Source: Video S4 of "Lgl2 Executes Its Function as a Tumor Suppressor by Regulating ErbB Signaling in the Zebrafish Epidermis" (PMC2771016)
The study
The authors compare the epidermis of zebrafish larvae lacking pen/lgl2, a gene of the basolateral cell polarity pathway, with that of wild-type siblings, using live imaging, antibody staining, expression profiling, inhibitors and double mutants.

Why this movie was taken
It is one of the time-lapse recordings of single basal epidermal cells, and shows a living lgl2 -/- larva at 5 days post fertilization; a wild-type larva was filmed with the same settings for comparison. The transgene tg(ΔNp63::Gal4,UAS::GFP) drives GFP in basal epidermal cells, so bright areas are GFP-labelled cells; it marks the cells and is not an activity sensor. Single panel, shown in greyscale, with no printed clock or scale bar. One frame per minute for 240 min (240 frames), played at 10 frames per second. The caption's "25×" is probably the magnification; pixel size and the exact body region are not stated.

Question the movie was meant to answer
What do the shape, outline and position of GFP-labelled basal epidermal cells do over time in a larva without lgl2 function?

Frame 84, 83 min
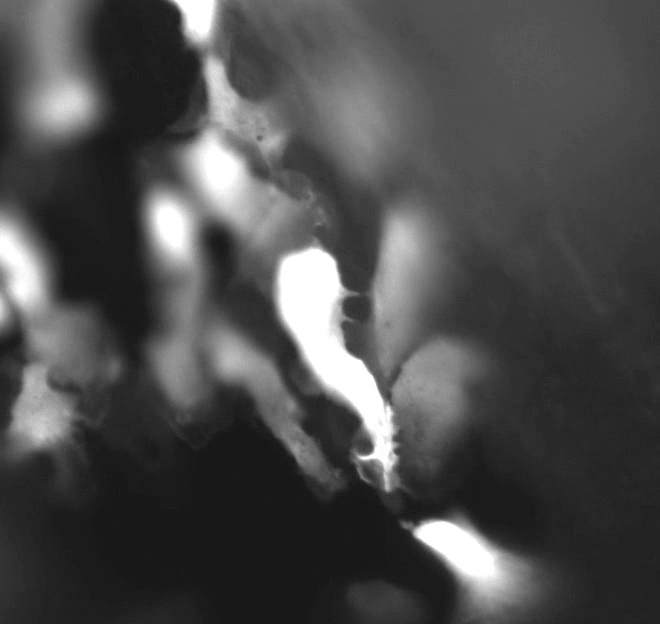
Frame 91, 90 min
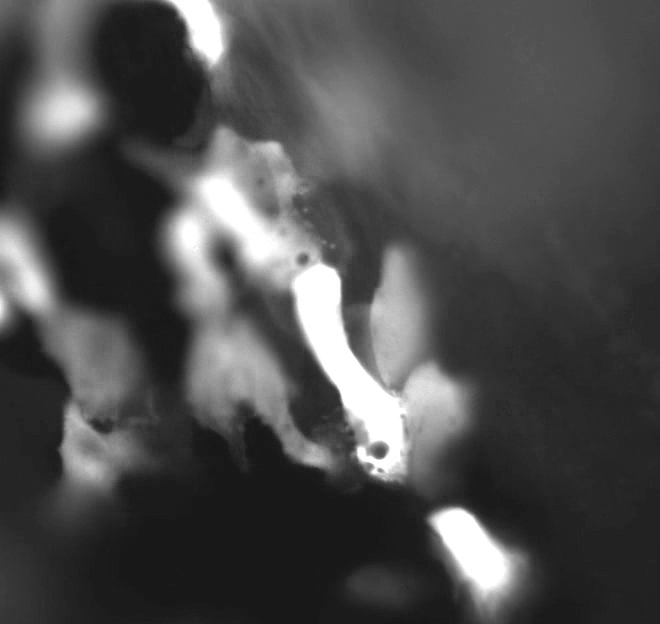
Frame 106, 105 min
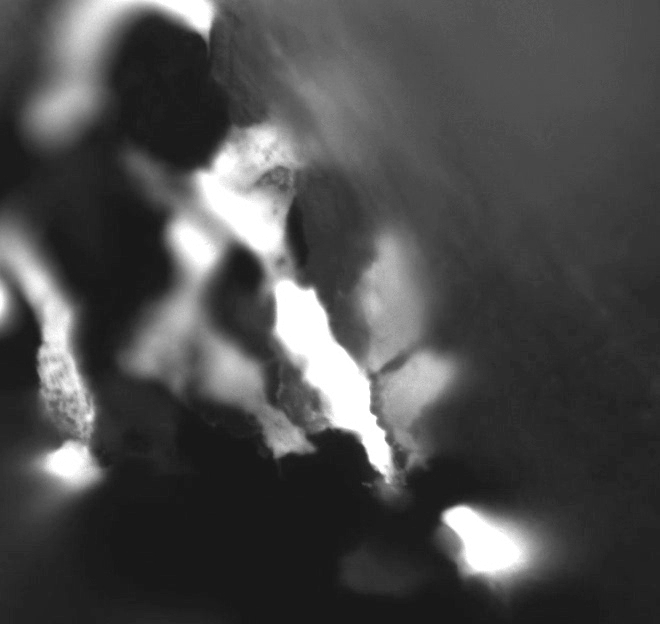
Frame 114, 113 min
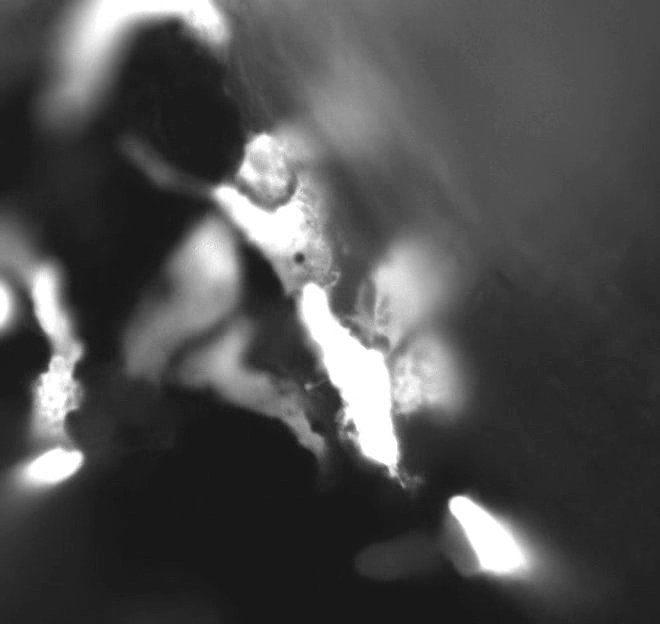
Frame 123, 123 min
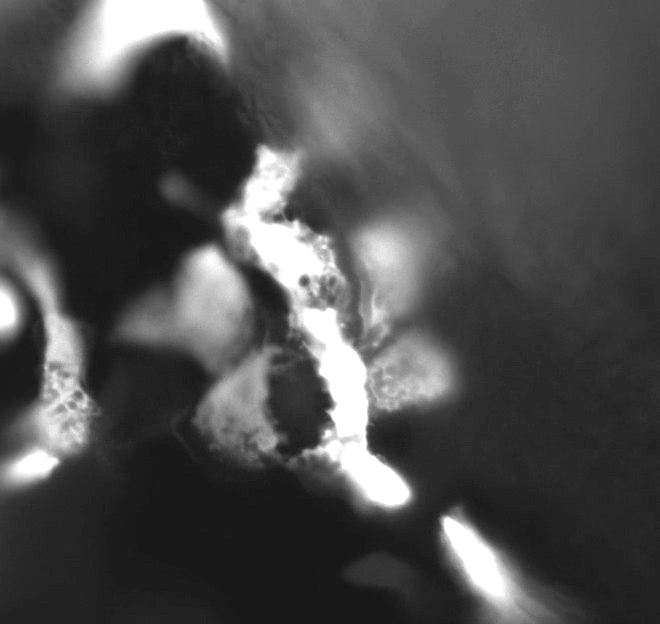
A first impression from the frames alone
Lamellae fail by round holes that open, leaving ribs, loops and threads. Frames: at 81 min the brightest cell's flank fringe contains one sharply round, rimmed dark hole. By 83 min that place is an open gap bounded by two threads. The front balloon of 80-81 min likewise becomes loops around dark gaps by 83 min. At 109-113 min a smooth lobe on the elongated neighbour becomes ribbed, and at 130 min loops and dots lie beside the brightest cell. This suggests sheets rupture from within, not only fold back from the edge. Established knowledge: holes nucleating and widening in very thin cytoplasm (macroapertures or dewetting) occur in other cells when cortical support or tension is altered. Inference: failure may come from sheet thinness or a weak actin network in addition to poor substrate anchorage, the explanation preferred in the notes.

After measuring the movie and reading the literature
Edge bays pinched off into cell vacuoles
In skin cells of fish lacking lgl2, one small round gap beside a cell did open and leave threads, but two of the three round edge holes we could follow did the reverse, closing and moving inside the cell as dark droplets, which looks more like cells gulping fluid than thin sheets tearing.

What cannot be tested comes first: cytosolic GFP in a widefield movie cannot show whether any hole pierces a membrane or any dark disc holds outside fluid. The wild-type movies do not serve as a control, because their cells scarcely move, and a disc detector did not reliably separate the mutant from the wild-type 20x movies.

The first reader proposed that thin sheets of lgl2-mutant basal cells rupture by round holes. Three round edge holes could be followed in S4. One opened; two closed.

The one that opened fits the description. On the brightest cell's flank a dark spot grows from 32 to 268 pixels between frames 79 and 83, empties to background, its walls thin, and two threads remain at 84. It begins where the cell body meets the fringe, and its outer wall cannot be told from a neighbour's glow, so a gap between retraction threads is at least as likely as rupture.

At the other named places no hole was seen to open. The front balloon at 80-83 is a filled sheet, 40-50 grey levels inside against about 26 outside, with a raised rim. The left-flank ribs curl into a loop and collapse to one thread. The 130-134 loop encloses background-level area, but how it emptied is not seen.

The two closures are clearer. At the front of the brightest cell a bay open to the outside at 87-88 narrows and is cut off by 91-92; its weakest wall rises from 110 to 238 and the disc then shrinks and fades by about 101. On the neighbour a ring at the edge at 88 is an internal disc by 90, its weakest wall rising from 118 to 184 by 92, though identity between 88 and 89 rests on the eye, and its hour-long life is long for a macropinosome. A third apparent closure is in the other mutant movie, S2, at 56-64.

The best explanation is vigorous ruffling and retraction, with some bays sealing into vacuoles. Ruffle closure into macropinosomes is well described in macrophages, and EGF promotes it in human keratinocytes. The source paper reports raised ErbB signalling in this mutant, but a causal link is untested. Dewetting holes are known in toxin-treated endothelium; nothing here shows a pierced membrane.

The source paper describes lamellipodia-like protrusions; the passages and Figs 1, 2, S1 and S4 mention neither holes nor vacuoles. What is left is a new setting for a known behaviour, on three events.

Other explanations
1. Sheet rupture by internal holes (the reader's view). For: the flank gap is round, empties to background and leaves threads in about 5 min. Against: 1 of 3 followed holes; starts at the cell margin; outer wall may be neighbour haze; the front balloon is filled. About 15-20% for the flank event, about 5% as the general way sheets fail.
2. Retraction threads or cell-cell tethers leaving a gap. For: two parallel threads towards the neighbour at 84. Against: the spot is nearly round at 79-82, before retraction is obvious. About 55% for the flank event.
3. A marginal vacuole or ruffle cup that reopened to outside. For: similar size and roundness to the closed discs. Against: no earlier internal disc seen. About 20-25% for the flank event.
4. Focus, saturation or compression artefact. Against: graded over several frames with walls thinning. Under 5%.
5. Cytoplasm pushed aside with membrane intact: not separable from 1 with cytosolic GFP.
6. For the closed discs: a neighbouring unlabelled object or fold overlapping the cell in depth. Widefield images cannot exclude it; the stepwise narrowing of the front bay speaks against it. About 20%.

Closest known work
Nearest: PMC8355319 (passages read): in macrophages, colliding or rolling ruffles seal into round macropinosomes. Same visible sequence; different cell, in culture, with membrane and PI3K labels. What is left as new is only the setting: apparent closure in basal epidermal cells of living lgl2 mutant larvae, 3 events in 2 movies.
PMC12017258 (passages read): EGF raises macropinocytosis in HaCaT keratinocytes; same cell class and receptor family, no Lgl, no fish.
PMC10959525 (passages read): transcellular tunnels open by dewetting in toxin-treated endothelium; the reader's mechanism, with membrane evidence we lack.
PMC8185649 (passages read): WAVE at edges of transcellular holes that reseal. PMC5490010 (abstract only): actomyosin cable limits tunnels.
PMC8291973 (keyword search only): hai1a zebrafish keratinocytes; no macropinocytosis passage returned.
PMC9203271 (abstract only): macropinosomes shrink by ion loss.
No search hit described macropinosomes or sheet holes in lgl2 mutant epidermis.

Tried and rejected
Misread seeds: flank numbers and neighbour disc after 88 in a check, front disc; replaced by checks. Two detector runs gave no output. The working detector gave 12 tracks in S4, 10 born during the movie, but by eye several are gaps between cells, so it is not a vacuole count. A matched S1/S2 run did not separate mutant from wild type at stricter settings and missed or barely caught the S2 disc: it came out against using absence in wild type as evidence. Wild-type S3 cells hardly move (2.9% of bright area changing per minute against 16.1%), so they also lack edges that could fail. Holes were sought inside the front balloon and a filled sheet was found. Not possible here: membrane continuity, fluid content, F-actin, depth.

